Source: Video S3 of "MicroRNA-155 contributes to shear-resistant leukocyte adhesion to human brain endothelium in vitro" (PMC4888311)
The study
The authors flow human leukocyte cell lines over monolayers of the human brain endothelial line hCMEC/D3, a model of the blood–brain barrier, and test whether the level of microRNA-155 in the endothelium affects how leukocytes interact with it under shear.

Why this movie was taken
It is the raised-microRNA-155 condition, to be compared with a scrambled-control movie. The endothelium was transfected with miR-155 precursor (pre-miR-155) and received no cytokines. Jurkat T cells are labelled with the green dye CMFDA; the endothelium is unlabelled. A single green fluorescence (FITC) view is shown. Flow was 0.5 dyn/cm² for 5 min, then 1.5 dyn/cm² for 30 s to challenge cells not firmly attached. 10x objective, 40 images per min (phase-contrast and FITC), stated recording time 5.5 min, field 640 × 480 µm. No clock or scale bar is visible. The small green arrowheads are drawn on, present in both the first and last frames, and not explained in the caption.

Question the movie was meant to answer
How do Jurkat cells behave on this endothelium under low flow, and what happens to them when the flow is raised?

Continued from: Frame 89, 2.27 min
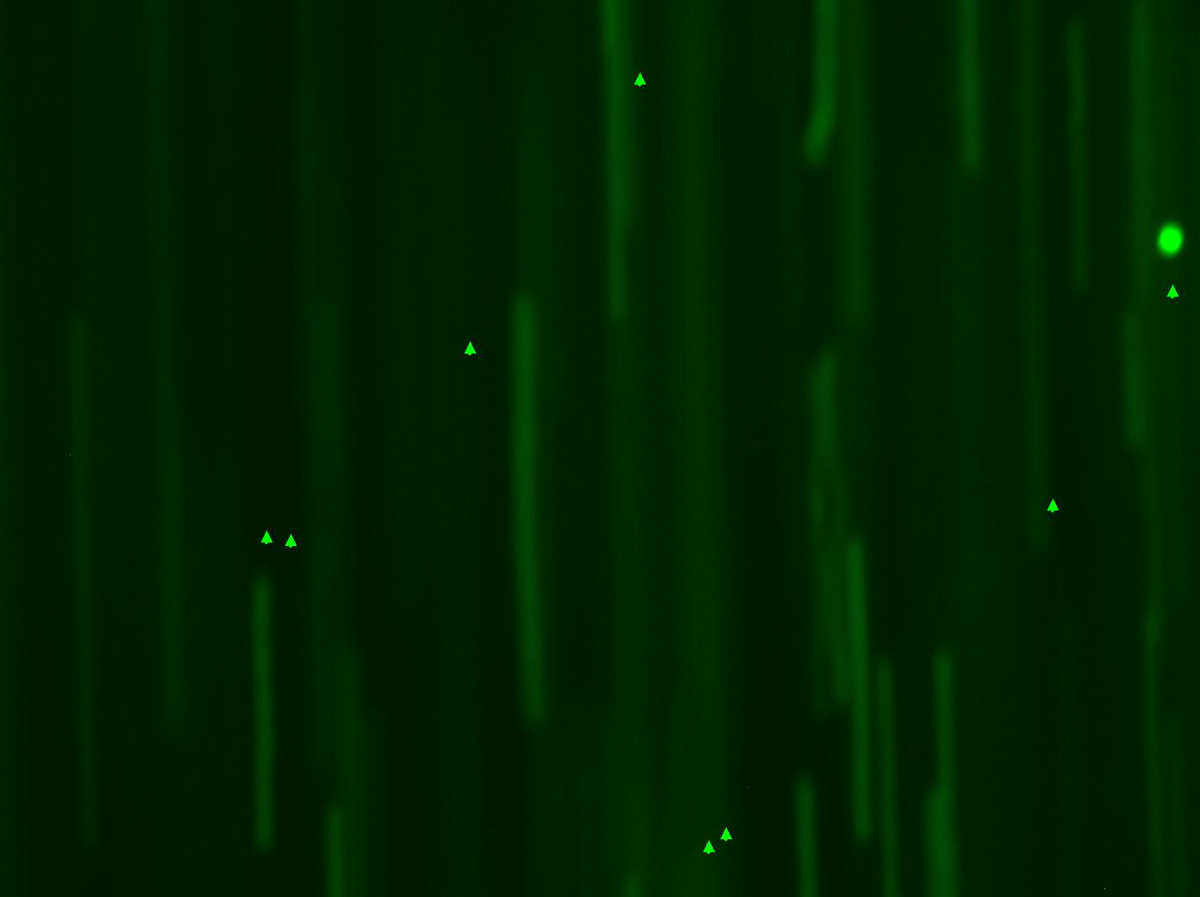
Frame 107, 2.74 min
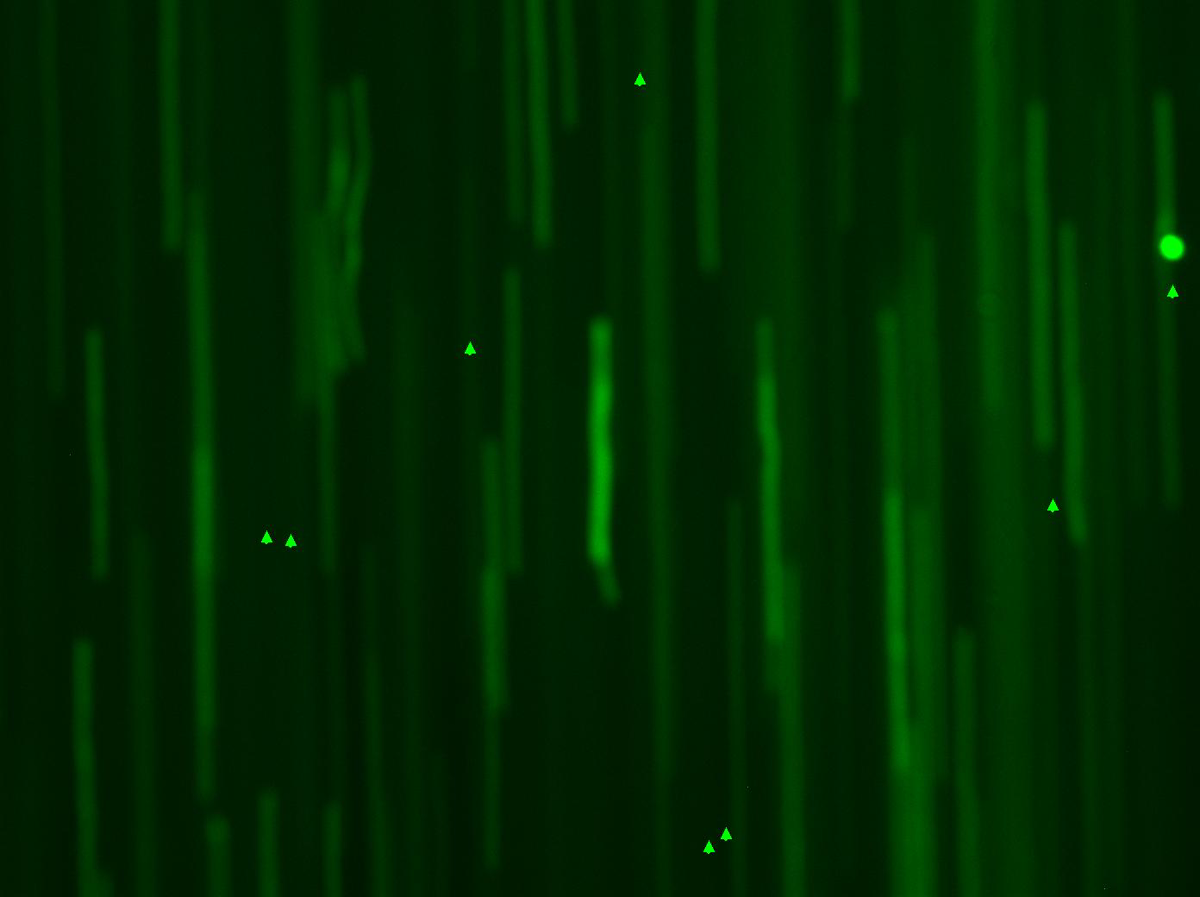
The miR-155-loaded endothelium now holds one T cell firmly, which settles the doubt at 2.27 min: the first captured Jurkat cell has stayed for about 28 s as a compact CMFDA signal. It slid only about 4 µm along the flow axis, mostly early, and its outline went from elongated to nearly round. This fits bonds shifting under drag until more integrin contacts shared the load, although the bonds are unseen.

A second cell shows the weaker outcome. It stopped near the upstream arrowhead at 2.61 min, slid about 18 µm in fits and starts over the next 5 s, stretched along the flow axis at 2.69 min and was gone by 2.71 min, so its bonds probably broke at low shear. Both slides point the same way, which gives the flow direction. The arrowheads may therefore mark brief captures as well as lasting ones.

Other cells passed unheld, though some slowed: the brightest new streak is only about 150 µm long, and one at 2.50 min had a bright segment midway, perhaps a momentary tether. Capture has begun, but remains rare.

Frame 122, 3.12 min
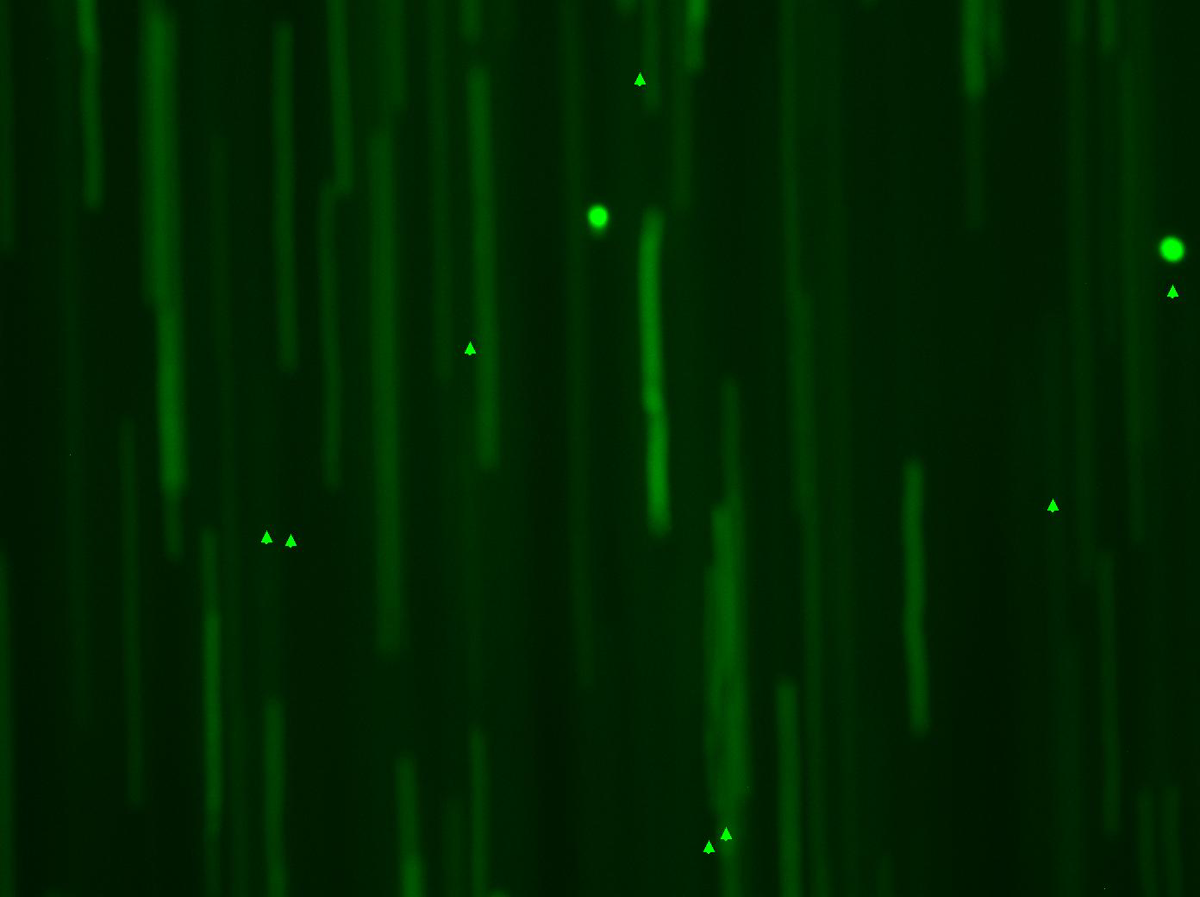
The miR-155-loaded endothelium has now slowed a T cell to a roll without stopping it, an outcome between free passage and arrest. At 2.92 min a smaller Jurkat cell touched down almost 40 µm upstream of the arrested one. It covered 17 µm in the first 1.5 s, then braked to an average of about 3 µm/s over the next 8 s, slid round against that cell's flank, and was released between 3.07 and 3.10 min. That is far slower than free cells, yet faster than T cells usually crawl, so it was probably rolling. Bonds were probably breaking behind it as others formed ahead, perhaps VLA-4 with VCAM-1. It moved the same way as the earlier slides, supporting the inferred flow direction.

The first cell held its place even while touched, so its adhesion is stable at low shear. Another compact cell appeared in the upstream part of the field only at 3.12 min, so its capture is unproven. Other brief stops, including two at 2.87 and 2.94 min, did not last. Contacts have become more frequent, but most still fail before arrest.

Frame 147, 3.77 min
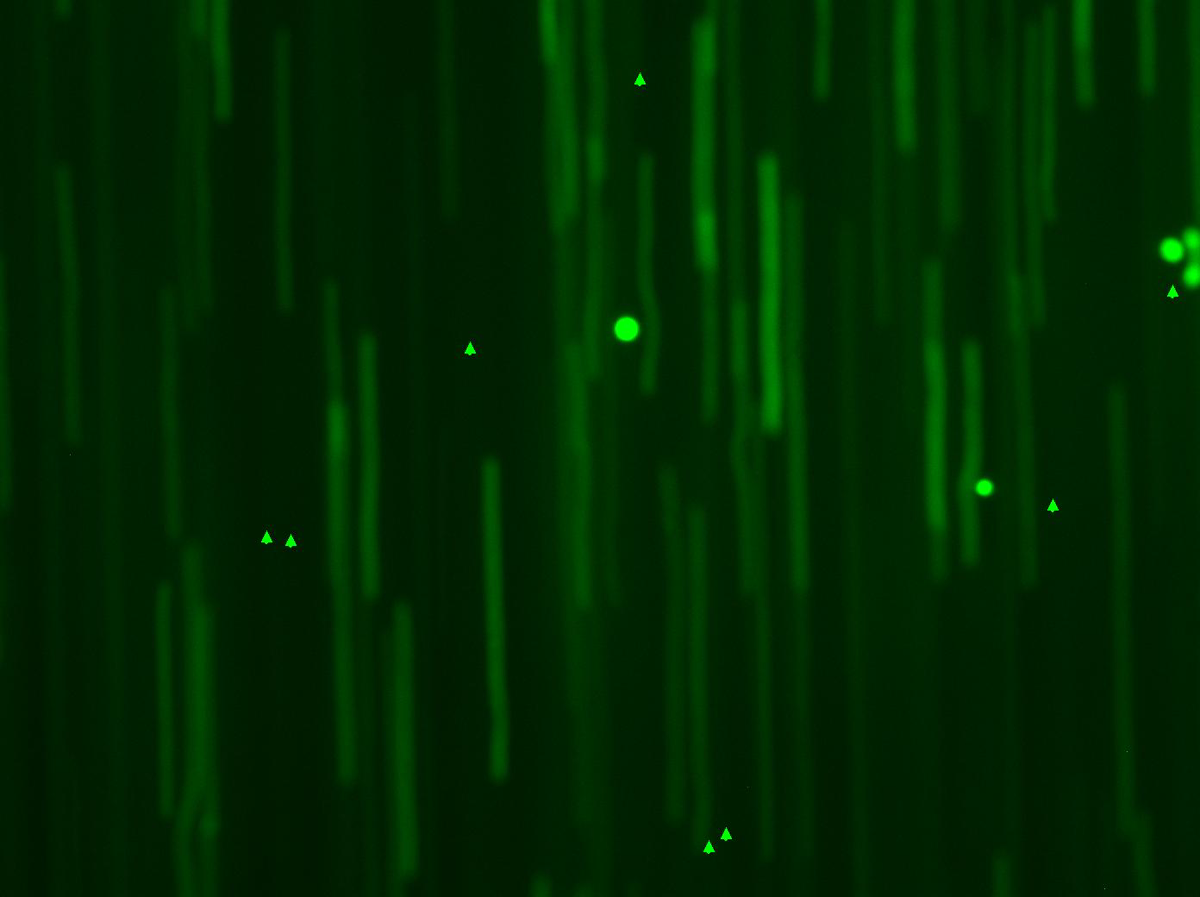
The miR-155-loaded endothelium is now converting more contacts into lasting adhesion. The unproven cell of 3.12 min was lost, but at 3.33 min another Jurkat cell stopped about 50 µm farther downstream, the streak leading into it suggesting abrupt capture. It slid some 10 µm, then only about 1 µm over the last 19 s: bonds probably slipped until integrins took the load.

A smaller cell, caught at about 3.54 min, rolled at about 4 µm/s between 3.56 and 3.67 min, then slowed to about 0.6 µm/s. It is braking but still creeping, so it has not arrested.

The site by the upstream arrowhead, which held a cell for a few seconds at 2.6 min, caught another at 3.25 min and lost it by 3.33 min. The monolayer may be stickier there.

The first arrested cell never moved. A neighbour lodged against its upstream flank by 3.43 min; now two dimmer spots lie there, either two cells or one that jumped during the exposure. Clustering could reflect an adhesive endothelial patch, cell–cell contact or slowed local flow. Most passing cells still escape, and only the control can assign this capture to miR-155.

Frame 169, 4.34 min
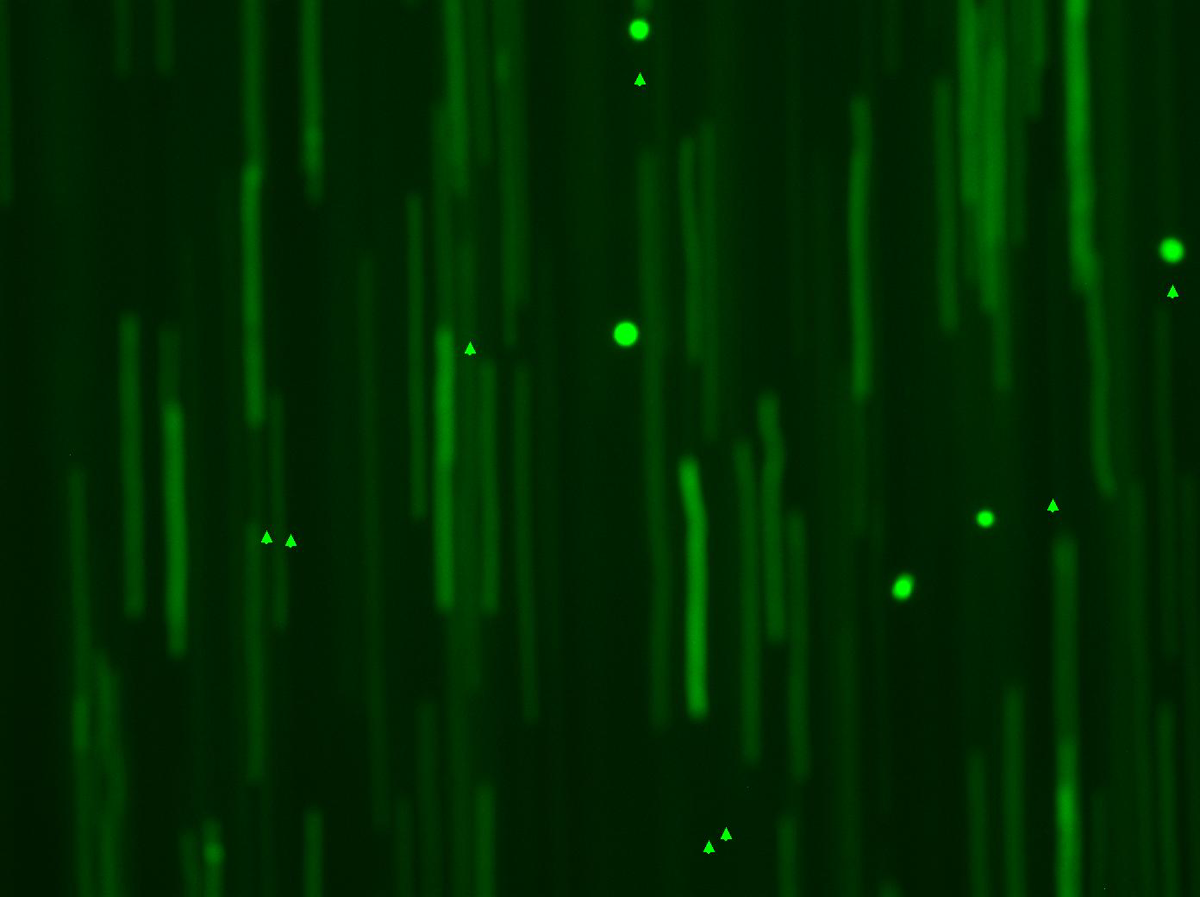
The miR-155-loaded endothelium is keeping its established Jurkat cells but losing most new ones, so holding is selective. The first arrested cell did not move, about two minutes after capture, whereas both dim spots against its flank were gone by 3.80 min; contact with an arrested cell was evidently not enough to retain them. The central cell crept only about 3 µm in 34 s. The smaller cell covered about 17 µm, pausing and then slipping up to 5 µm at a time, probably as bonds break and re-form without integrins fully locking.

Failed stops fall repeatedly at the same sites. Near the lateral edge where a cell paused at 1.91 min, one stopped at 3.85 min and another at 3.92–3.95 min. Close to the upstream arrowhead, cells stopped at 3.98, 4.03 and 4.18–4.23 min and left, before a further cell caught at 4.29 min and stayed, sliding about 4 µm so far. These patches are probably locally more adhesive, or stand proud of the monolayer.

A bright cell touching down just upstream of the small cell at 4.05 min was gone in the next image. One other compact cell, new at 4.34 min, remains unproven. Passing streaks are no longer than before, so the flow challenge has probably not begun.

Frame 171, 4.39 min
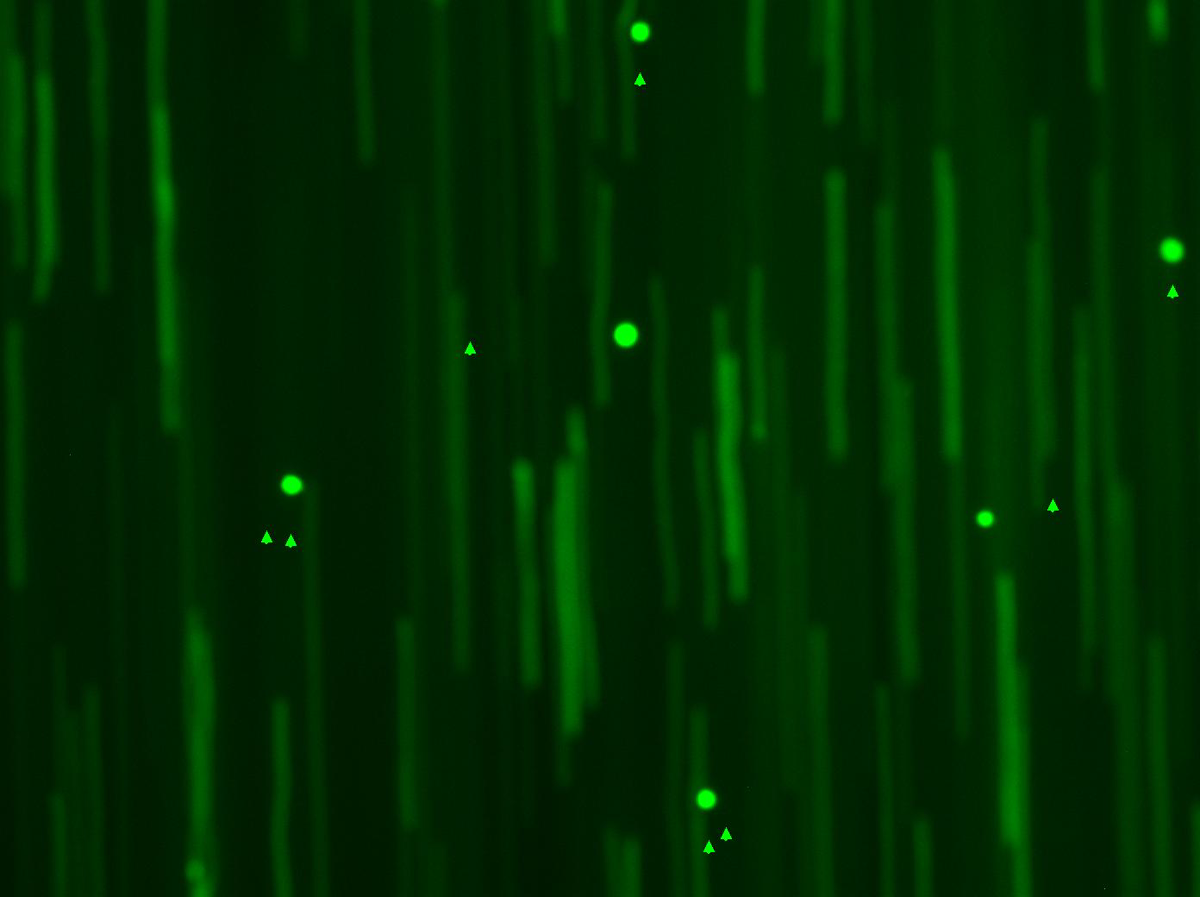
The miR-155-loaded endothelium caught two more T cells within 3 s, and both are still slipping under drag, so neither is yet proven arrested. By 4.36 min one had appeared upstream of each paired set of arrowheads; a streak leading almost to the one in midfield suggests capture during the exposure. By 4.39 min each had moved about 11 µm downstream, roughly 7 µm/s, while its outline became rounder. That is far slower than the free cells and resembles the initial slip of earlier captures, when first bonds probably break and re-form before integrins can take the load.

The cell near the upstream arrowhead has held since 4.29 min, its slip now down to about 1 µm in 3 s. The unproven cell of 4.34 min, downstream of the small creeping cell, was gone by 4.36 min. The first arrested cell, central cell and small cell barely moved. Capture is accumulating despite frequent failures. Streak lengths are not clearly greater, so stronger flow has not visibly tested these bonds.

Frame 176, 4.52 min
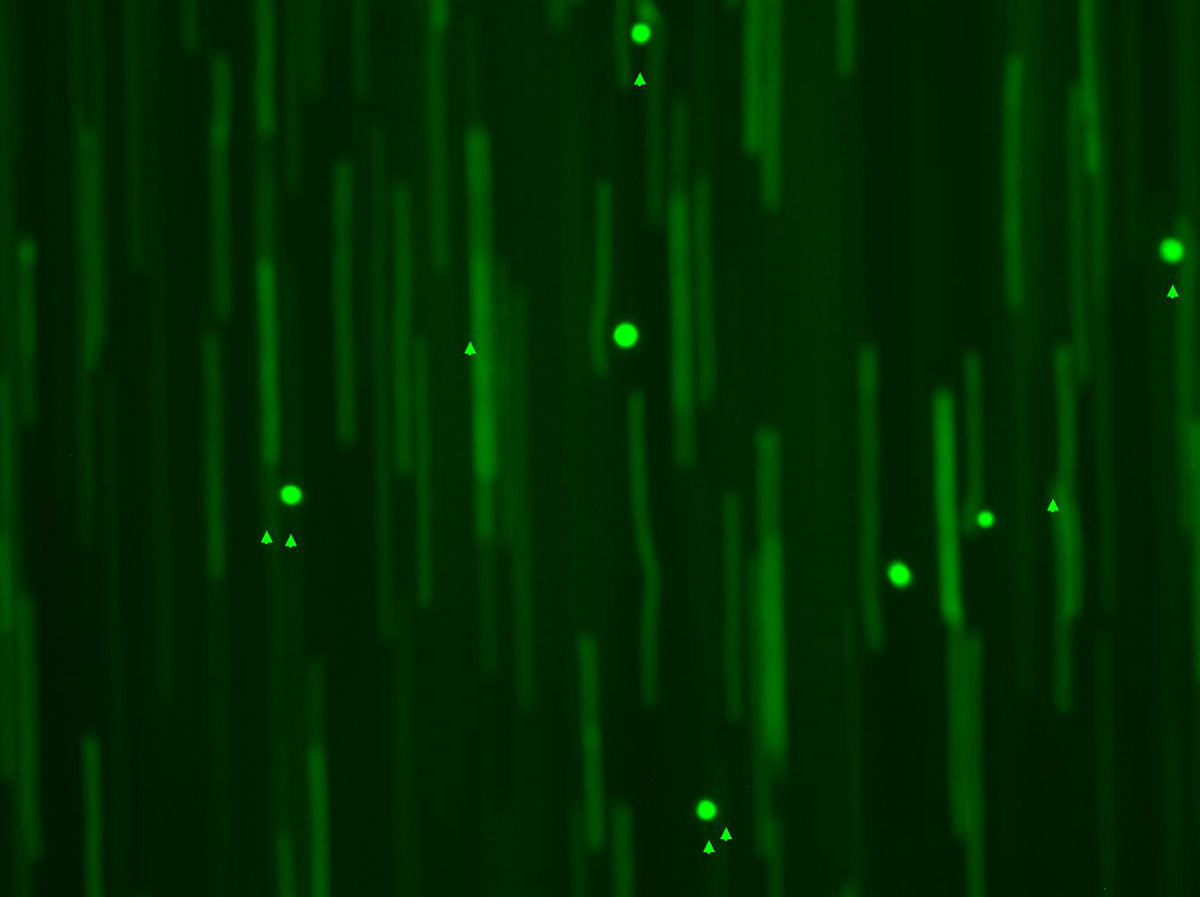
The miR-155-loaded endothelium is now turning slipping T cells into held ones. Of the two caught at 4.36 min, the one nearest the downstream edge slid about 6 µm, mostly in the first 3 s, then almost stopped. The other crept about 5 µm at a steadier 0.7 µm/s, a tenth of its earlier speed. This braking probably means integrin bonds are forming faster than drag breaks them. The small creeping cell has paused, moving less than 1 µm where its old pace would have carried it about 4 µm; a pause this short does not show that it has arrested.

Another Jurkat cell tethered at 4.49 min, with a streak leading into its bright spot. By 4.52 min a compact cell lay about 30 µm downstream, probably the same one still slipping at about 20 µm/s, so unproven.

Stops at 4.42 and 4.47 min lasted no more than one image, so most contacts still fail. The older arrested cells held, and passing streaks are no longer, giving no sign of raised flow.

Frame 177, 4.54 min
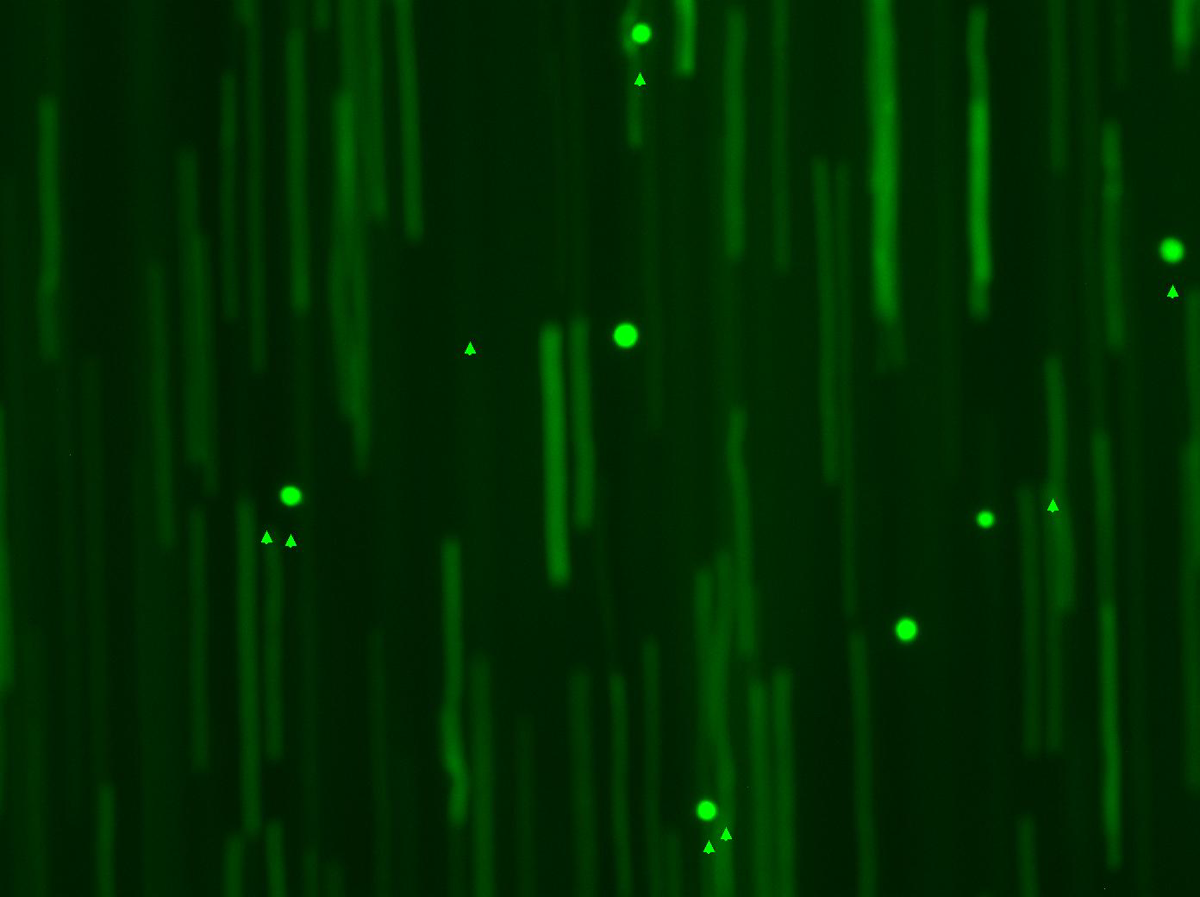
The miR-155-loaded endothelium is slowing one T cell to a roll without yet stopping it. The cell caught at 4.49 min travelled another 30 µm or so along the flow axis in 1.5 s, repeating its previous step. That supports it being one cell rolling at about 20 µm/s and confirms that it had not arrested. Unlike the two cells caught at 4.36 min, it shows no braking, so its bonds probably break about as fast as new ones form. Yet its outline is compact and round, where steady motion through a long exposure should smear it. It may therefore advance in jumps between brief tethers, though a short exposure would also explain this.

The six other bound Jurkat cells held, with any movement at or below about 1 µm, including the small cell, which is still paused. No other new contact lasted. Most complete, bright streaks remain about 130–150 µm long, so raised flow has still not visibly challenged these bonds.

